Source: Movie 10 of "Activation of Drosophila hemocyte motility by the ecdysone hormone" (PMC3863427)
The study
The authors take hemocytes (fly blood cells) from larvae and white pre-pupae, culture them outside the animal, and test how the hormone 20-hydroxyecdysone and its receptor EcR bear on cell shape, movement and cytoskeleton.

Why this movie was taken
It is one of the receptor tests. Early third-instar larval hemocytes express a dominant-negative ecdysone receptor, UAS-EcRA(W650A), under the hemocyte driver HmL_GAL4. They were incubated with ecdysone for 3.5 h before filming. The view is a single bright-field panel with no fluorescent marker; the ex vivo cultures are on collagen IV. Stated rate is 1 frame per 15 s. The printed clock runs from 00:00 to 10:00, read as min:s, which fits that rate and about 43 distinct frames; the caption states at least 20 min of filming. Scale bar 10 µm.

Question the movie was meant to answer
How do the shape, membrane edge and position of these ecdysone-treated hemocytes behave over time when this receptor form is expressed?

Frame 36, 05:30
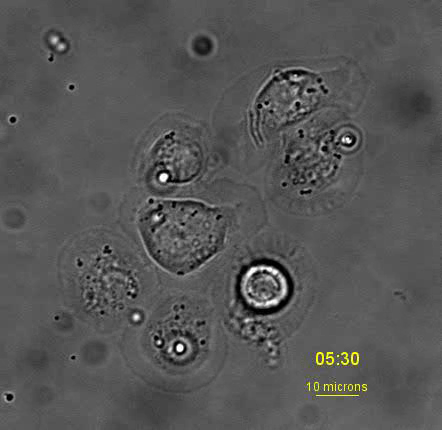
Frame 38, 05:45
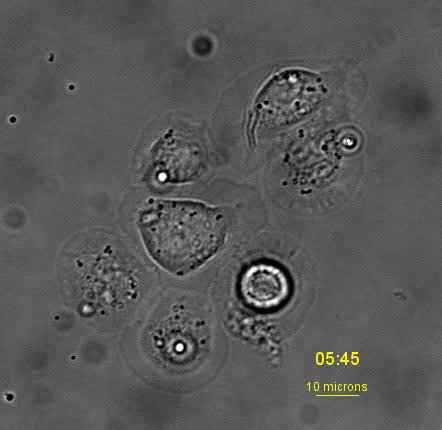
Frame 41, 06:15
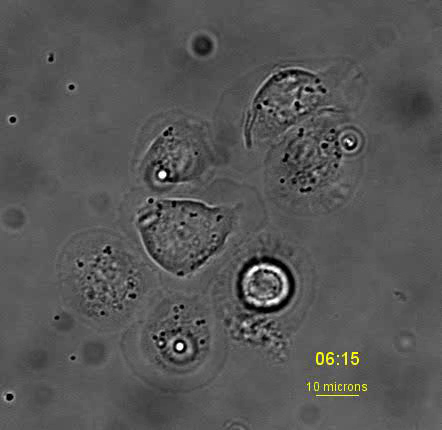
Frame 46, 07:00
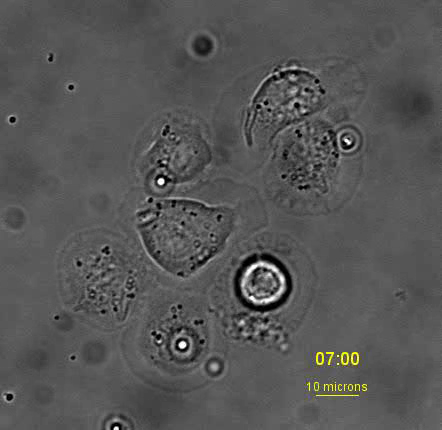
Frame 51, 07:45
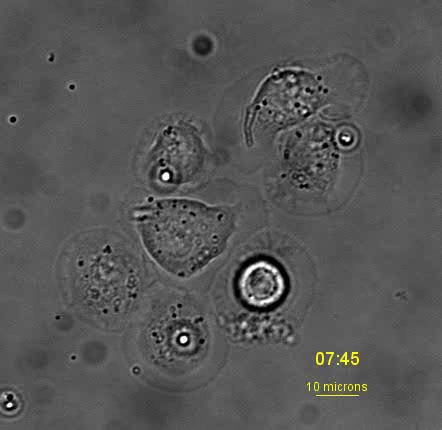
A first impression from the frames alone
A round refractile body at the cell corner becomes a straight striped bar that then slides in and out of the outline. Seen: until about 05:15 the corner holds a round, bright body with a dark rim. It elongates at 05:30-05:45, and from 06:00 it is a straight bright bar between two dark lines, a few micrometres long. It later projects about 1 µm beyond the corner and draws back repeatedly. The notes settle on a membrane fold, but that does not explain why a sphere-like vesicle occupied the site first. Inference, three options: (a) a rod-like object seen end-on that tips over; end-on it would guide light and look like a bright dot, so it could be an ingested rod, crystal or microbe; (b) a vacuole that reaches the cortex, flattens or tubulates and fuses to form a fold; (c) an unrelated fold that replaces a vesicle lost from focus. Option (a) or (b) would be an uncommon event in these cells.

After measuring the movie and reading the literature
A dot in one blood cell becomes a bar
In one fly blood cell, once, a bright dot at the cell's corner turned within about 30-45 seconds into a short straight bar that then pivoted and slid, most likely a small stiff rod seen first end-on and then side-on, though what it is and whether it lies inside the cell were not tested.

This is one event in one cell. Two other cells in the movie carried bright dots that I followed, and both stayed round. None of five other movies showed the same change, though several are too coarse for this to weigh much.

What is missing comes first. No z-stack, membrane dye, dextran, polarised light or bacterial stain exists, so identity and whether the object lies inside or on the hemocyte are untested. The one runnable test of a constant-width rod came out against it: the core is 1.26 um wide as a dot and 0.92 um as a bar. An end-on rod may focus light into a wider spot, but that is inference.

The observation itself holds. For five minutes the cell's corner carries a dark-rimmed bright dot; between 05:15 and about 06:00 it becomes a straight bar about 3 um long. Length at half height exceeds 2 um in 0 of 17 dot images and 17 of 18 bar images. The centre moves steadily and no round body is left in view. The bar is straight within 0.13 um in 18 of 18 images, turns about 50 degrees between frames 48 and 49, and its tip moves to and fro by about 1.8 um while debris stays nearly fixed. That it crosses the body outline is a visual judgement.

A stiff rod tipping over explains this best, at about 70%. Straightness through the swing is the main support. The dimming with length over all images fits, but also fits a stretching vacuole; within the bar phase it appears by one measure and not by the other, and so does the re-shortening at frame 48. I therefore no longer lean on either. A vacuole turning into a tube gains some ground from the narrowing. A fold replacing a vanished vesicle is less likely: the folds visible in the upper-right cell are longer and bend.

A bacterium is a plausible identity because short rods drift past cells in the Movie 9 file, where one particle at a cell edge ends up inside. No free body in this movie is as long as the bar.

The paper's Figs 1-4 and S2-S3 do not show it, nor do the passages I read. Rod-shaped bacteria on and in fly hemocytes are known (PMC3972680). The finding is an ordinary single case and says nothing about the receptor.

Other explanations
(b) Vacuole flattens or tubulates into a straight fold or tube (about 18%). For: it held the site first; it narrows as it lengthens, as a stretched body would; all-image length-brightness trend fits too. Against: stays straight to <=0.13 um through about 50 deg in one step.
(c) Unrelated fold replaces a vesicle that leaves focus (about 10%). For: folds exist; paired dark lines in the upper-right cell. Against: those are longer and visibly curved and bend; centre path is continuous; no vesicle seen leaving. Departure in z not excluded.
(d) Drift, focus or compression artefact (<2%): debris nearly fixed; 2 of 2 comparison dots in other cells stay round.
(e) Receptor effect: untestable from one object in one cell with no matched control.

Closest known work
NEAREST, opened in passages: PMC3972680. Same: intact rod-shaped E. coli on, entering and inside fly hemocytes; phagolysosomes often at the periphery. Differs: deliberately infected adults, fluorescent labels, known identity. Left as new: only one unlabelled time-lapse example of apparent tipping, pivoting and sliding, if it is a rod.
PMC5638882, opened in passages. Same: rotation and tilt of rod cargo in live cells. Differs: 40x80 nm gold rods, A549 cells, DIC.
Not opened (search listing only): PMC11025115, rod shape and orientation in wrapping by model membranes; PMC3812043, ecdysone and hemocyte immunity.

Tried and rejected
Capsule model fit gave no output; replaced by moments (14) and checked by half-height widths (40), which failed to confirm the within-bar dimming and f48 re-shortening. f54 half-height length (1.53 um) is an outlier where the bar core breaks into spots. Automatic outline crossing: unusable scatter (26). Automatic rod detection in Movie 9 returned many moving-cell fragments (21); only visible rods kept. Searches on rod rotation in phagocytes (24, 25, 33, 34, 38) gave no closer match. Frames 1-9 shape values unreliable (bright upper edge, ringed dot).

